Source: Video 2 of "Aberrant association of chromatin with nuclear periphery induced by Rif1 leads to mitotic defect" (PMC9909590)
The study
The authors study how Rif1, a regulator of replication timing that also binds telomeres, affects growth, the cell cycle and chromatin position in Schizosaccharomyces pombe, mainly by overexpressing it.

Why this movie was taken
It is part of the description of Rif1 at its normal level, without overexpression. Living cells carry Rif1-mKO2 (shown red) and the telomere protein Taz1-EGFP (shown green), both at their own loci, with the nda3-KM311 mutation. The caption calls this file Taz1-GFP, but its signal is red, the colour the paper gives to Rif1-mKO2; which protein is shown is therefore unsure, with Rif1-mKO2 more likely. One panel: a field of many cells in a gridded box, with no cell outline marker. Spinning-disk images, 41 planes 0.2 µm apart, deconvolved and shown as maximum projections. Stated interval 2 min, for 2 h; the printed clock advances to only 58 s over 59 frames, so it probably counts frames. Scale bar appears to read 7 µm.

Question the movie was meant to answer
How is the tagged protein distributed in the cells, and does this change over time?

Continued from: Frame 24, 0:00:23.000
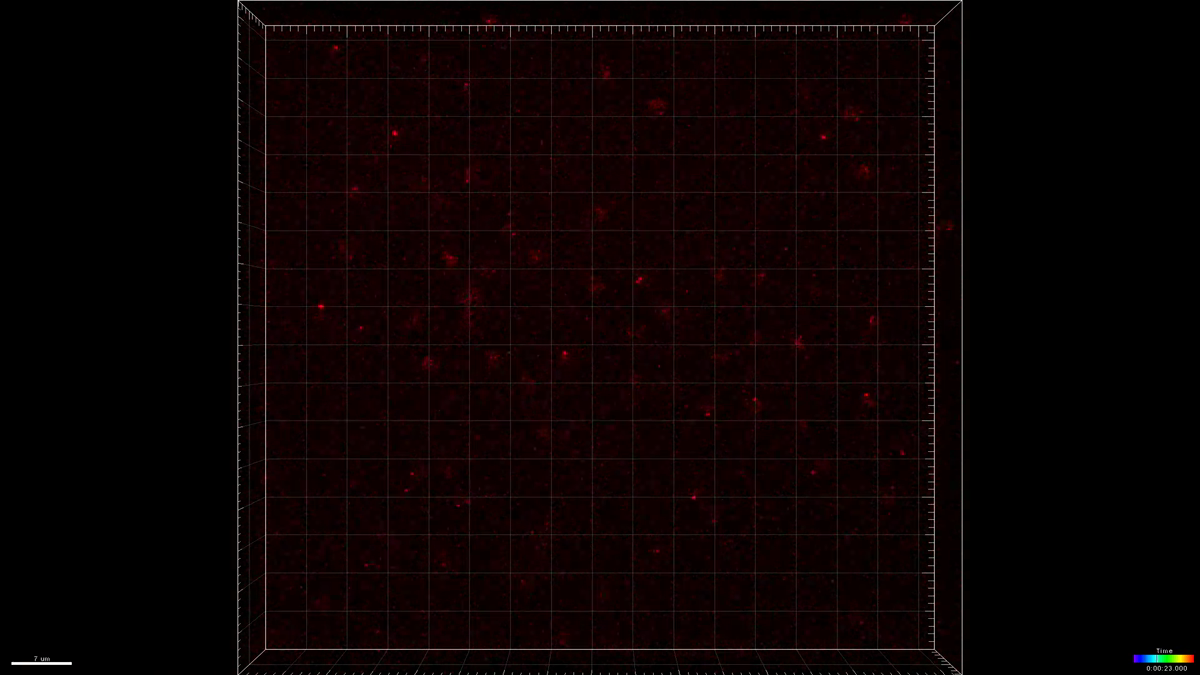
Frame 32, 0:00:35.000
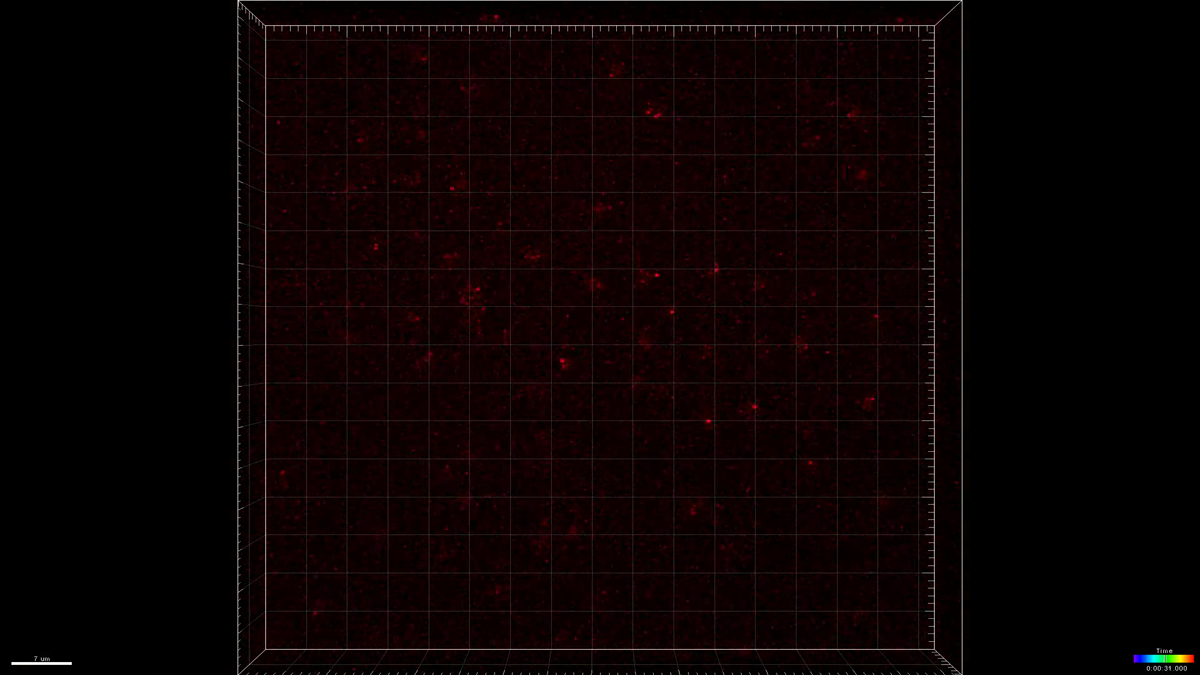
Two nuclei that had drawn their telomeres into one tight spot now divide. At the left edge, the spot loosens and weakens over several frames, then two faint Rif1 patches move apart from about 4 to 8 µm on either side of its old place. In the upper left, a spot that stays sharp for about four frames opens to roughly nuclear width and gives two faint patches about 3.5, then 7 µm apart. The companion Taz1 recording shows each tight spot breaking into small dim ones that separate with the patches, so tight clustering, declustering and anaphase follow one another in both cells. The earlier upper-left pair holds at 7 to 9 µm.

Left of centre, a close pair of foci travels about 6 µm over four frames, then stops. It probably belongs to a cell from the left edge that slid inward and is swinging back, so the whole nucleus is being carried.

Elsewhere, the compact focus just left of centre persists, and the broad hazy body above it still lacks a telomere marker of its own. Near the top centre, a hazy nucleus gains strong Rif1 foci on telomere spots that Taz1 already marked, consistent with more Rif1 there or flicker.

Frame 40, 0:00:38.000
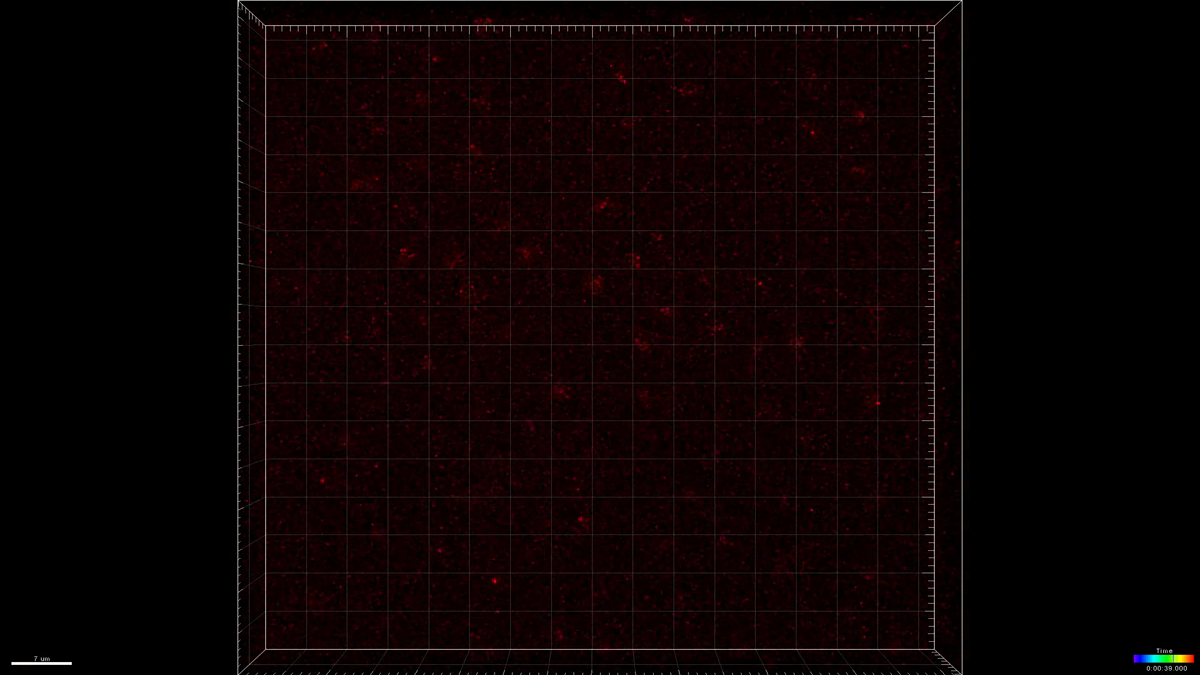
Several more nuclei divide in this interval. The top-centre nucleus loses its strong foci, stretches, and its halves go from about 3 to 7.6 µm apart. A nucleus right of the middle is carried several micrometres, scatters its foci and separates to about 8 µm. Two neighbours lower and farther right lose their tight spots together and then split in parallel to about 7 to 8 µm; their Rif1 daughters are barely above background, but Taz1 spots in the companion recording show the separation clearly. Loss of strong Rif1 foci in these cells is therefore mitotic telomere declustering.

The compact focus just left of centre is different. It gives way to a weaker haze about 3 µm lower, but a bright Taz1 spot moves there too, so the nucleus has shifted and its Rif1 signal has weakened while its telomeres stay clustered.

Two upper-left nuclei gather before they loosen. One, carrying a close pair of foci, travels about 4 µm inward, tightens to a single sharp spot, then scatters into several foci in haze. Its neighbour's spot brightens, drifts about 5 µm and opens into haze. Approach to mitosis is likely, though no daughters appear yet.

The field is dimmer and speckle high, so bleaching probably contributes and protein loss cannot be inferred.

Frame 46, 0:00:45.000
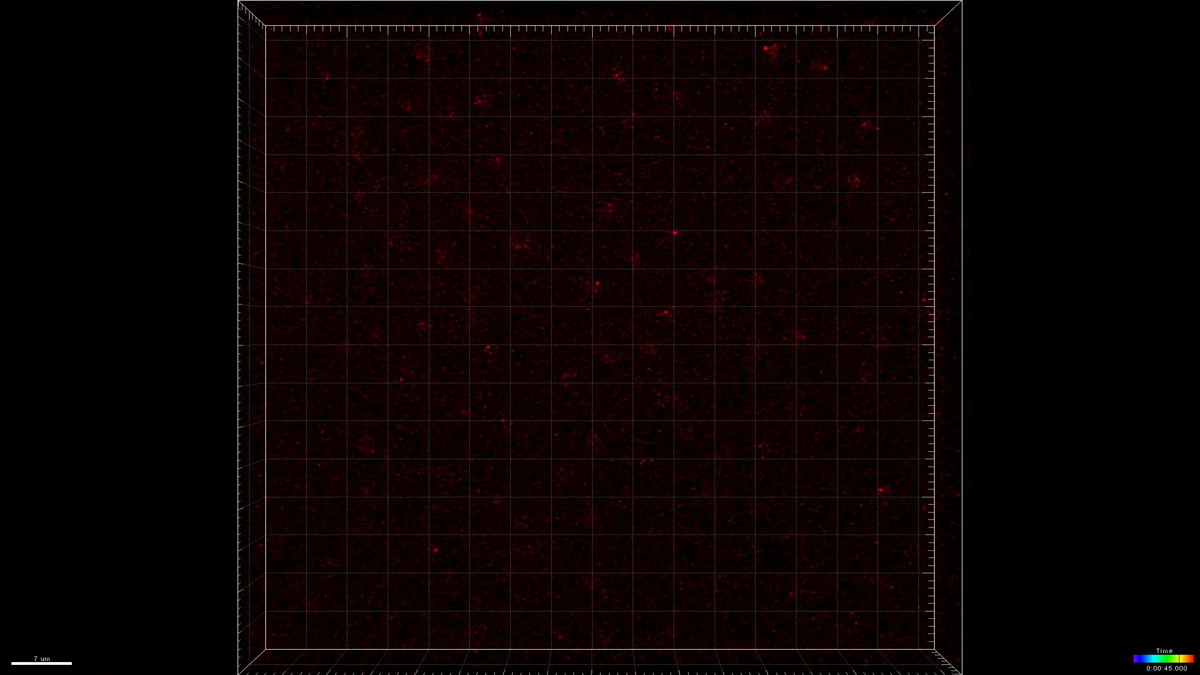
The upper-left nucleus whose tight spot opened at the last note now divides. Its haze splits into two weak patches that move from about 2.5 to 7 µm apart over four frames, with Taz1 spots parting along the same line. Tight clustering again comes before declustering and anaphase.

A central nucleus shows one dominant Rif1 focus that changes shape and briefly strings into a short row, with haze around it. The companion recording keeps a bright Taz1 spot there throughout, so its telomeres were already clustered; varying Rif1 on that cluster, or noise, explains the changes better than new gathering. A spot low and left of centre also sharpens and holds its position for about 12 min at the stated interval, which would suit a non-dividing nucleus.

The nucleus left of the central one, a daughter of the first division, gains bright foci for about two frames, then returns to granular haze. Two compact spots near the bottom disappear, but loss of protein, dispersal and movement out of the imaged depth are not distinguishable. At the upper right, a nucleus drifts in from the field edge by about 1.5 to 3 µm per frame, so cells there are starting to slide.

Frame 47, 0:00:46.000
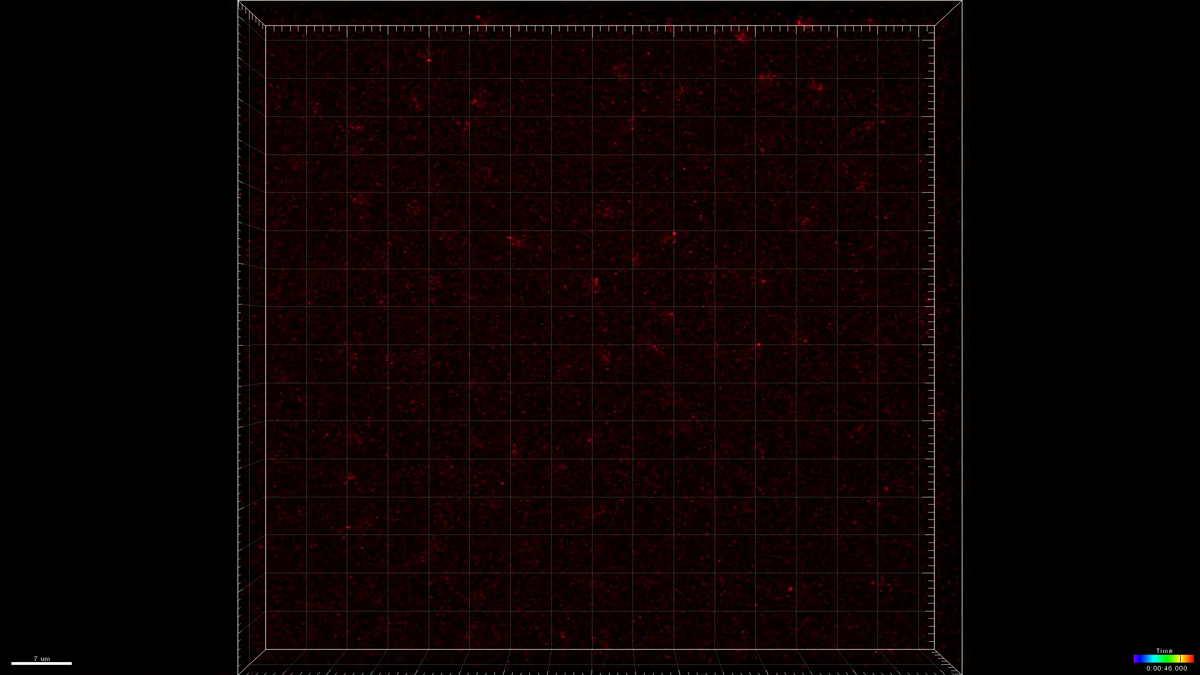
Cells in the upper right are sliding inward together; they are not dividing. Each nucleus visible there one frame ago reappears about 3 µm lower with a similar set of telomere spots, and another comes in from the field edge above. Central nuclei barely move, so the shift is local, as expected if loosely held cells are pushed or carried. Patches that seem to flank the old nuclear positions are these displaced neighbours, not daughters. The upper-left pair that divided in the last interval stays about 6 to 6.5 µm apart.

The central nucleus keeps its Rif1 at the same place, now as a dimmer, short row, which still suits a persistent telomere cluster. A nucleus above and to its right keeps its sharp focus and shows more haze beside it, so clustered and dispersed protein coexist there.

The spot low and left of centre has vanished, so I can no longer call it stable. Dispersal, flicker or movement in depth could explain this. Single-frame foci appearing to the right of centre are not yet evidence of clustering.

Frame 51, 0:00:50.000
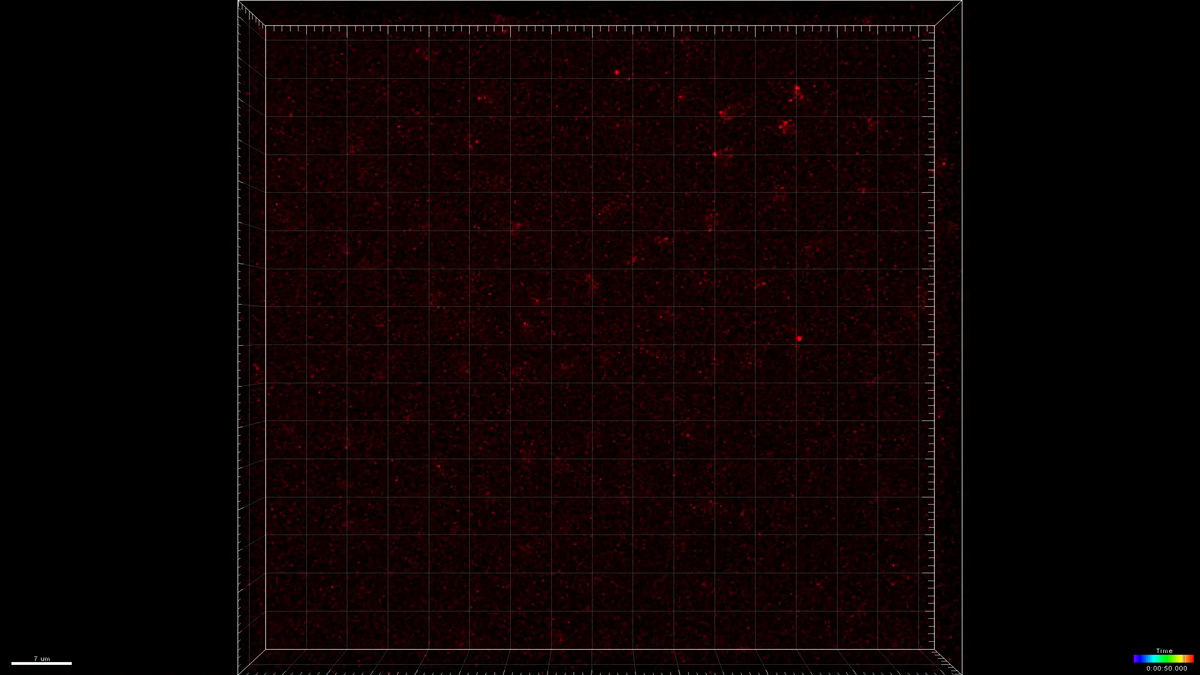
The upper-right cells keep sliding inward as a group. At least four nuclei move about 9 to 13 µm in the same general direction, mostly over the first three frames, and another follows from the field edge. Central nuclei barely move, so this is local sliding of cells, perhaps from pushing or loose attachment. The moving nuclei keep foci within haze and carry roughly 1.7 times the Rif1 signal of long-resident nuclei. Cells arriving from outside the imaged area would have been bleached less, so this suggests that bleaching, more than loss of Rif1, dims the rest of the field.

The central nucleus's dominant Rif1 focus weakens in steps into haze at the same site. Its Taz1 spot in the companion recording stays bright, so its telomere cluster has not come apart; less Rif1 on it, or noise in a bleached signal, explains the change better. Conversely, a Rif1 spot right of centre sharpens and holds its place for about four frames on a steady Taz1 spot, as expected for a clustered nucleus. Near the top, haze becomes one compact spot in the last frame only, so flicker remains possible.

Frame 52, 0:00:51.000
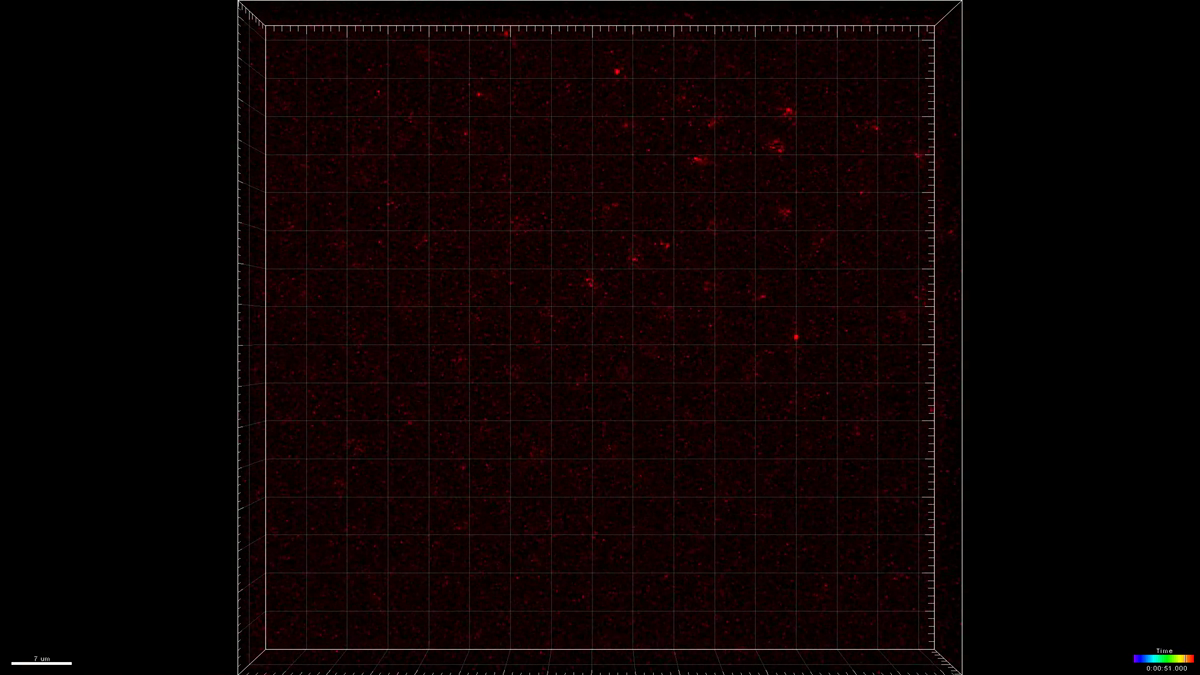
The upper-right cells are still sliding together, without dividing. At least four nuclei move another 2 to 3 µm, mostly downward and slightly inward, and one from the field edge comes in by a similar amount. Two neighbouring pairs travel as units, each keeping a spacing of about 4 to 5 µm. That favours attached cells, or nuclei within one cell, being carried passively over spindle elongation. Central nuclei shift by less than about 1 µm, so the movement remains local.

The top spot stays compact and in place, which makes flicker less likely, and the spot right of centre also stays tight. Both coincide with a bright Taz1 spot in the companion recording, so both are clustered telomeres, though neither shows much surrounding haze.

The central nucleus regains a few small Rif1 foci at its old site, where Taz1 has stayed bright, so its telomeric Rif1 varied without being lost. One sliding nucleus instead turns its sharp focus into a short row, which could be telomere loosening or nuclear rotation. No chromosome segregation is evident.

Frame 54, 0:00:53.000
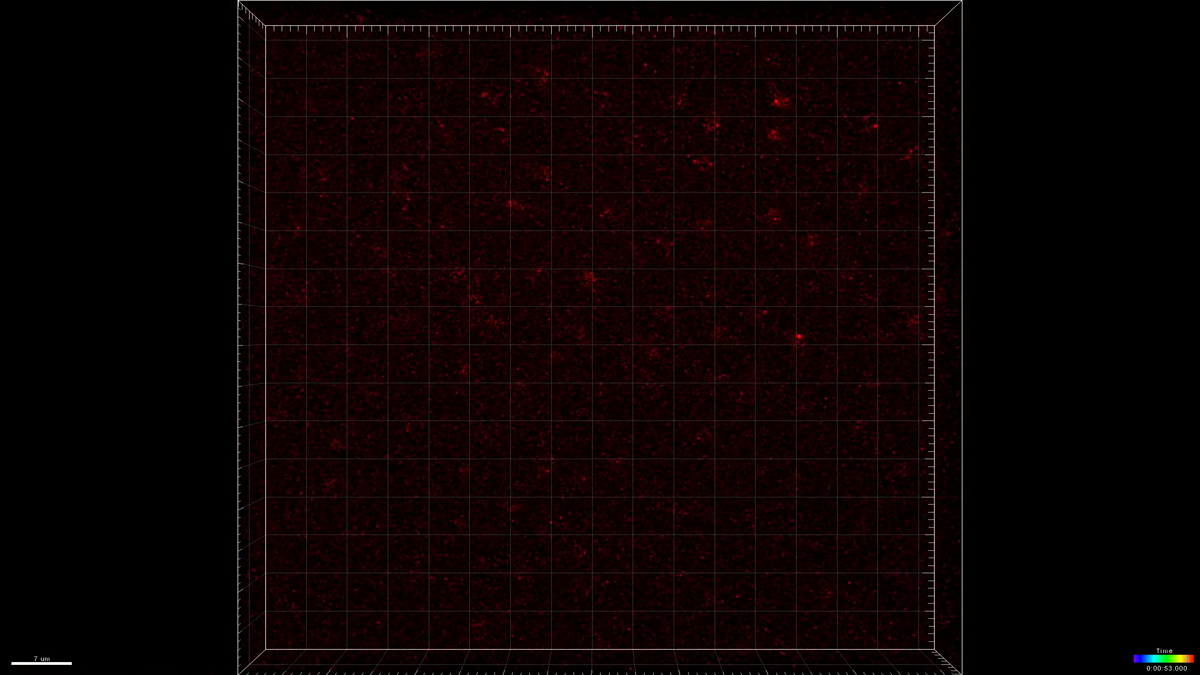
The top nucleus is probably entering mitosis. Its compact spot first weakens, then leaves only faint foci about 3 to 4 µm away. In the companion recording its telomeres go from one dominant Taz1 spot to about five dimmer ones as the nucleus moves, so declustering explains the change better than loss in depth.

The upper-right cells have largely stopped sliding. Two nuclei remain almost in place, while one pair moves back upward by about 1.5 to 2 µm in the last frame and keeps a spacing near 4 µm, perhaps settling after a push. One settled nucleus now has foci at both ends of a patch about 2 µm wide, within nuclear size, so anaphase is not shown. The spot right of centre persists and now has some haze beside it, while the central nucleus weakens, then returns as a granular patch, showing again that its protein was not lost.

Upper left of centre, several hazy nuclei with small foci become visible. Their Taz1 spots were already there and jump sideways together by about 3 µm in one frame while a neighbour stays still, so another group of cells has slid; new protein or division is not needed.

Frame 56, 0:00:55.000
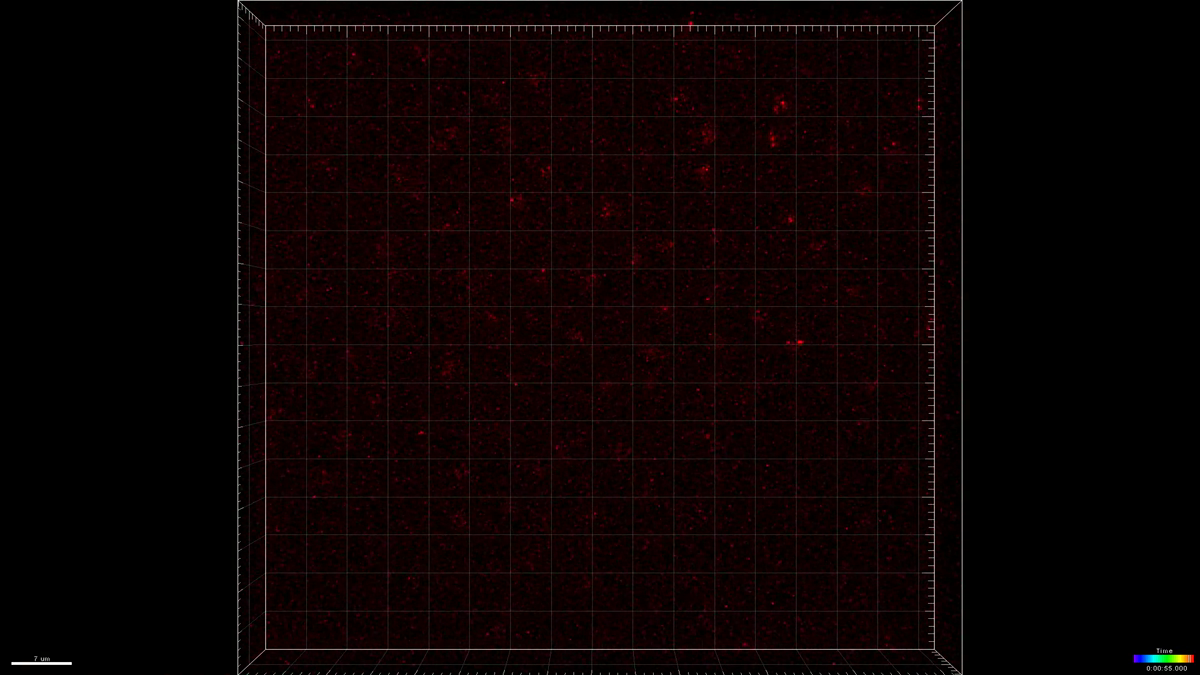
The nucleus right of centre gains a second Rif1 focus while its telomere cluster holds. Its compact spot stays bright for one more frame, then a strong focus and a weaker one lie about 1.5 µm apart. The companion recording keeps one bright Taz1 spot under the strong focus and none under the weaker one. The weaker focus may therefore be Rif1 on a chromosome arm or noise; the cluster coming apart, or early anaphase, is not supported.

The top nucleus keeps its telomeres scattered in about five dim Taz1 spots, with Rif1 almost lost in the background, so it is probably in early mitosis.

In the upper right, nuclei rearrange their foci while mostly moving little, which supports the sliding having largely ended. The nucleus with foci at both ends draws them into one focus beside haze, and then keeps a single main focus, which weakens anaphase there further. A nucleus just to its right instead resolves a bright patch into a short row, so Rif1 foci seem to gather and loosen independently in neighbouring nuclei.

The central nucleus fades again to faint haze, and several hazy nuclei upper left of centre also weaken; flicker, bleaching or drift in depth could explain this. No new daughter pair is convincing.

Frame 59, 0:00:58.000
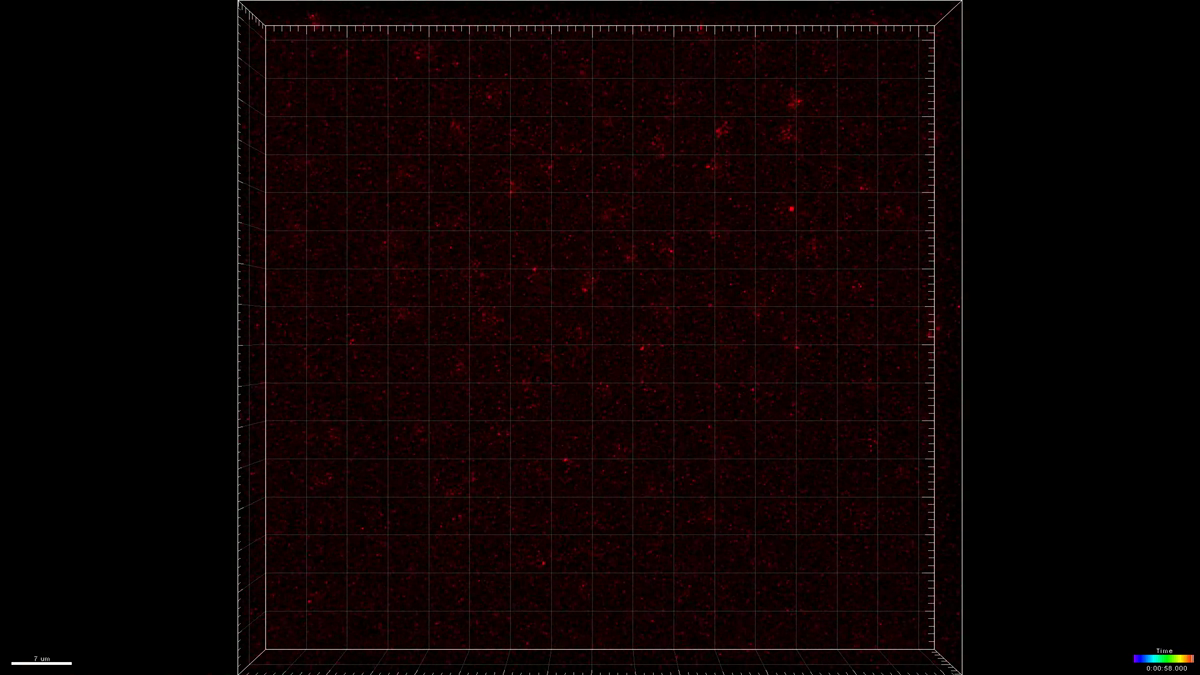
The top nucleus is probably dividing. Its faint Rif1 resolves into two weak patches, and its scattered Taz1 spots in the companion recording part from about 3.5 to 5 µm; the Rif1 patches end about 7.5 µm apart, but they barely exceed the background.

Right of centre, two Rif1 foci weaken in one frame, and then only faint haze and a small dot remain at the same site. A bright Taz1 spot outlasts that dimming and weakens only in the last frame, so Rif1 on the telomere cluster, or its detection, has dropped before any sign of declustering. No separating daughters appear there.

An upper-right nucleus does the opposite: its modest Rif1 focus brightens over three frames into the tightest spot in the field, moving only about 1 µm, as expected if telomeres gather or more Rif1 binds them. Just above, two nuclei shift together by about 2 µm and keep their spacing, so small passive cell movement continues. The lower one spreads its sharp foci into granular haze.

A central nucleus recovers a focus within haze and keeps it for two frames, again arguing against protein loss. Across the movie, the foci-plus-haze pattern persists in the population while individual nuclei keep changing. Speckle rises again, so total protein levels cannot be judged.

